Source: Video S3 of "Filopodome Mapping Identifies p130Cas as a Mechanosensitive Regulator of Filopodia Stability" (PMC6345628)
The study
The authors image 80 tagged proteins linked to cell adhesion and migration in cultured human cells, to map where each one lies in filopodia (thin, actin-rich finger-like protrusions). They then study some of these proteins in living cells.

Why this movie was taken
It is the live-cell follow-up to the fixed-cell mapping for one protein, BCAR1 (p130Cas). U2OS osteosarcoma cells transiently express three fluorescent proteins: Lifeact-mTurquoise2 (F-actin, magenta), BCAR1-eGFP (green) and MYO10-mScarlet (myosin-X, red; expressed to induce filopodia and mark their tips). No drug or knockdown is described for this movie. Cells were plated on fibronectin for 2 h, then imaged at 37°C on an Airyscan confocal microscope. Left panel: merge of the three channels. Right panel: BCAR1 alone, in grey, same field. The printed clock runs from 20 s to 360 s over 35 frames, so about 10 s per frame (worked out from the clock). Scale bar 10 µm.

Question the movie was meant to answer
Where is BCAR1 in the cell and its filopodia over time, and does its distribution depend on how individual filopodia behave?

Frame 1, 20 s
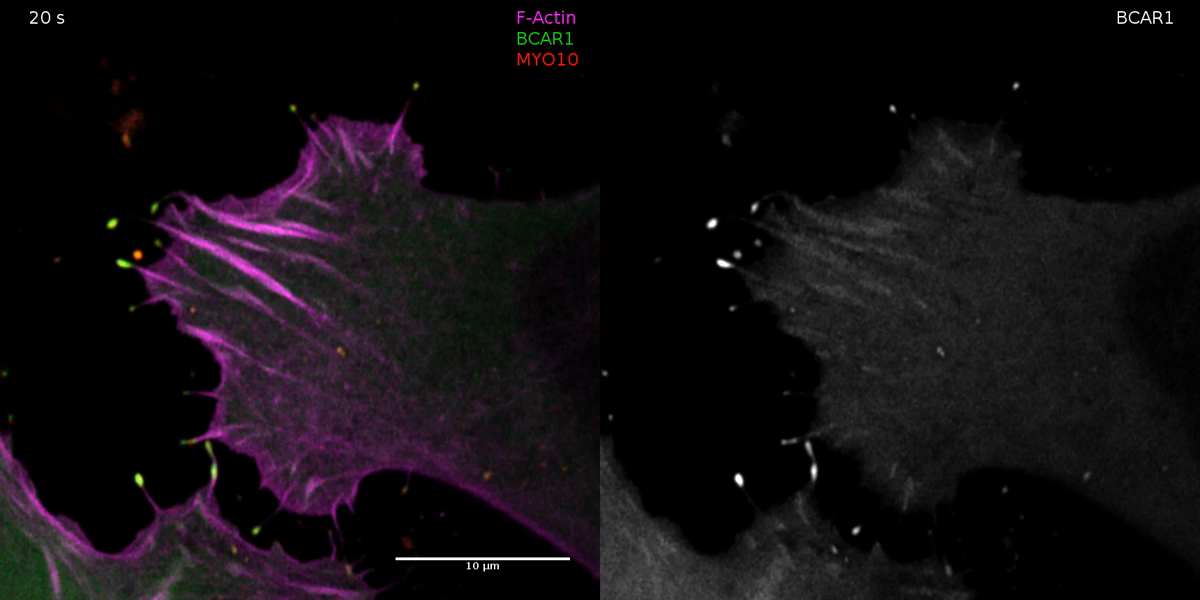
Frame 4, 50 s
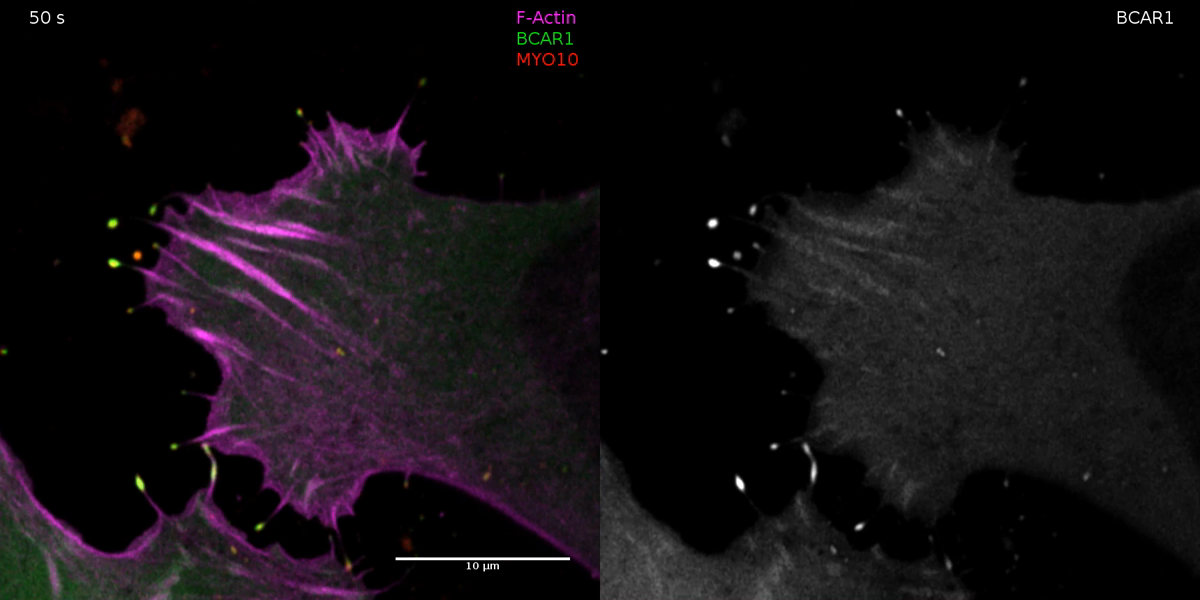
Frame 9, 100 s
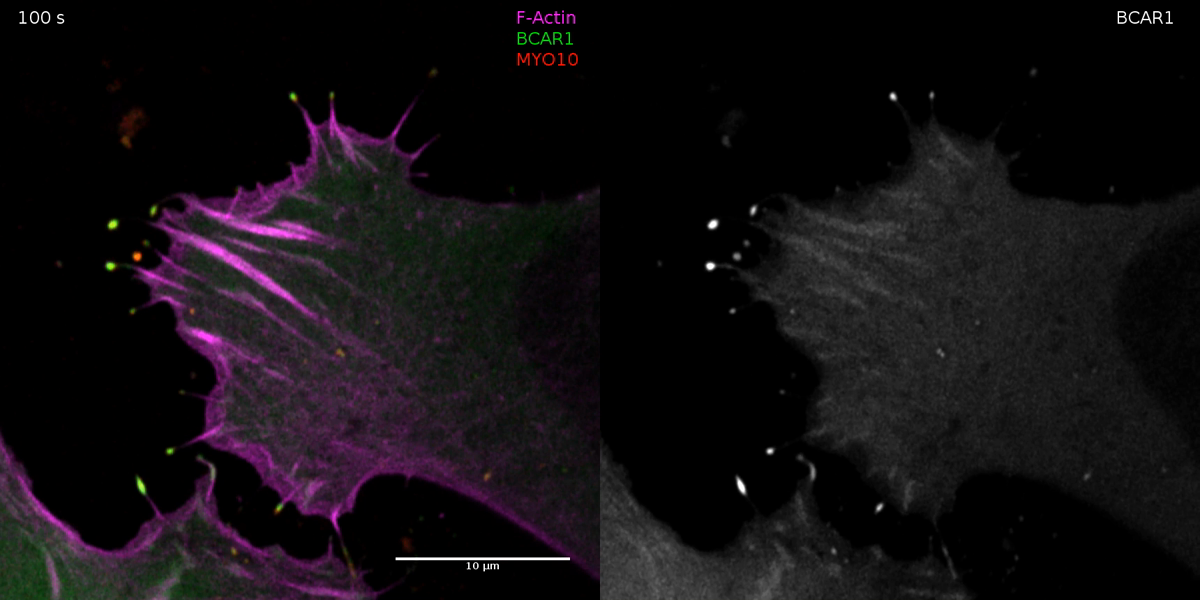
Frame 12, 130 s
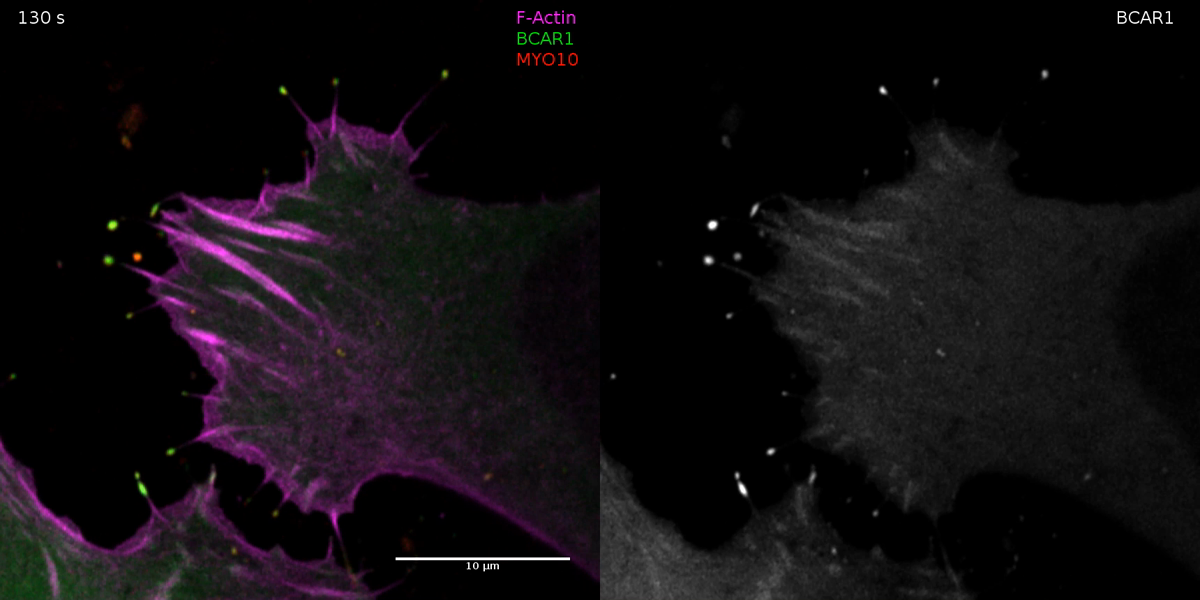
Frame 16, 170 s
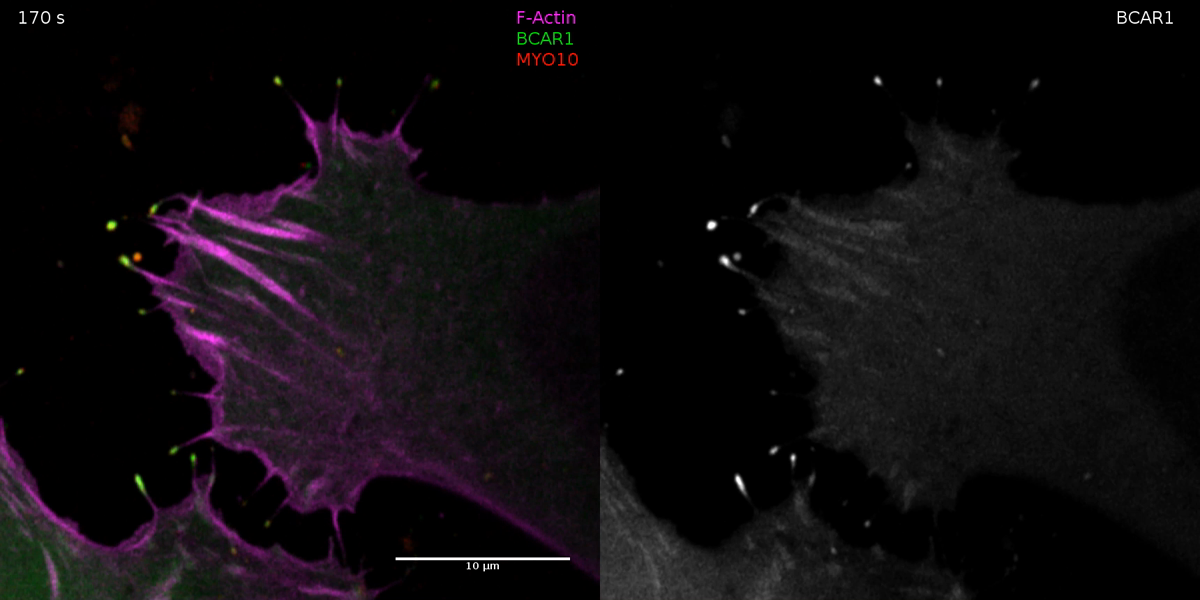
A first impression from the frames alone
A stationary MYO10-rich spot holds only moderate BCAR1 for the whole movie, even while an actin sheet reaches and leaves it. Seen: the round spot has a much higher MYO10-to-BCAR1 ratio than tips a micrometre or two away and hardly moves in 340 s. The sheet spreads to it at about 210-250 s and withdraws without changing its composition. Established: MYO10 accumulates at filopodium tips and can activate integrins. Inference: MYO10 amount does not set BCAR1 amount. The spot may be an adhesion without active integrin or Src/FAK signalling, an upright filopodium seen end-on, or a membrane remnant detached from the cell.

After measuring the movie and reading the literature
Stationary red dot, probably not a living filopodium
One bright dot beside one cell carries, in 35 of 35 frames, more of the myosin-X colour relative to the p130Cas colour than any of 405 filopodium-tip detections in the same movie, and it is probably an inert particle or remnant, though the movie cannot prove that.

What cannot be settled comes first: this is one spot in one movie, already present at the first frame, with no z-stack, membrane label, bleaching recovery or single-label control. Its identity is inferred.

The first reader saw it correctly. It is present in 35 of 35 frames with a MYO10/BCAR1 display ratio of median 2.04 (range 1.78-2.52). None of 405 measurable tip detections, from far fewer tips, reaches that; their maximum is 1.62. Red is clipped in 26 of 35 frames, so the gap is understated. A few dim blobs below the brightness limit do have high ratios. The spot moves about 0.12 um in 340 s, and the actin sheet that reaches it around frames 22-25 neither pushes it nor leaves a lasting colour change.

Two corrections apply. Its brightness is not constant: both colours sink to about two thirds by frames 25-31, soon after contact, then partly recover. A tip 2.4 um away does much the same (r=0.91), but other objects do not all agree, so focus is likely rather than proven. And that tip is almost as still as the spot, so immobility is not special.

I favour an inert particle, a detached remnant or labelled aggregate (60%). No shaft or clear actin of its own is visible, and 3 of 5 compact static objects share its colour range. The case is imperfect: the other 2 of 5 do not, only one of the five lies off the cell, irregular deposits are redder still, all are much dimmer, and the off-cell deposit's ratio falls while the spot's rises slightly. Autofluorescent debris (15%) and an end-on filopodium (15%) remain open. That the green is BCAR1 is also unproven.

The wider inference, that MYO10 amount does not set BCAR1 amount, is not supported by this object. Across 23 approximate positions outside the cell the signals rise together (Spearman 0.70). Missing Src/FAK signalling is a weak explanation, since the paper finds BCAR1 at tips when Src, FAK or myosin II is inhibited.

No other movie shows a matching spot (0 of 5). Video S1 has only an irregular red patch (ratios 1.52 and 1.04), and none of the others includes BCAR1.

The paper does not discuss the spot; Figure 5C is cropped elsewhere. Its claim that BCAR1 is always at filopodium tips is not challenged by something not shown to be a filopodium. Release of vesicles from filopodia is known (PMC11257967); what remains new is only this spot's colour balance. Stationary red dots might be counted as long-lived filopodia by spot tracking (inference; method).

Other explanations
1) Autofluorescent debris without MYO10-mScarlet: about 15%. For: orange deposits in the same field. Against: little turquoise-channel signal (blue about 15 versus red about 200, a check, partly compression ripple); but the deposits are also low in blue, so this does not separate them. No single-label control.
2) A living filopodium seen end-on or with its shaft out of focus: about 15%. For: round; some genuine tips show no shaft; a genuine tip is nearly as still; intensity moves with that tip (r=0.91). Against: 35 of 35 ratios exceed all 405 measured tip values; not displaced by the sheet.
3) A true tip adhesion with MYO10 but little BCAR1 (low integrin or Src/FAK signalling): about 7%. Against: the paper reports BCAR1 tip recruitment insensitive to Src, FAK and contractility inhibition. Integrin activity is untested here.
4) Display or codec effect: about 3%. Red clipping lowers the ratio, so it cannot create the outlier; panels have zero shift.
General claim that MYO10 amount does not set BCAR1 amount: not supported. Without the spot the two rise together (Spearman 0.70 over 23 position clusters); correlation only, one movie.

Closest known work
Nearest paper opened: PMC11257967 (passages), a review: filopodia and other protrusions can release vesicles by cutting, including by pulling force on adhered protrusions. Same: a possible source of a detached body. Differs: no MYO10/BCAR1 composition in the passages read. Left as new: only the colour composition of one spot, and detachment was not seen.
PMC11527427 (opened in passages): U2OS filopodia hold hundreds of Myo10 molecules, widely varying in number. Same: cell type, MYO10-rich puncta. Differs: attached filopodia, no BCAR1.
Abstract openings only: PMC10585809 (macrophage filopodial tip vesicles are shed); PMC5674152 and PMC11473597 (migrasomes on retraction fibres); PMC8456781 (MYO10 and talin as integrin activators at tips). None of these openings mentions a MYO10/BCAR1 comparison.

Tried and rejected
Panel misregistration (zero shift). Saturation as the cause (it works against the finding). A continuum of measurable tip ratios reaching the spot (maximum 1.62 against its minimum 1.78; dim blobs excluded). Hidden shaft (none at high gain in six frames). Shared drift as proof of substrate attachment (dy correlations 0.52, 0.41, 0.30, -0.10, -0.24, -0.56 with non-tip objects; too loose). Immobility as a mark of debris (a tip is nearly as still). Photobleaching comparison with the irregular deposit (too noisy). A field-wide focus change as full explanation of the dip (objects disagree). Repeat tests in S4, S5 and S6 (no usable channels).

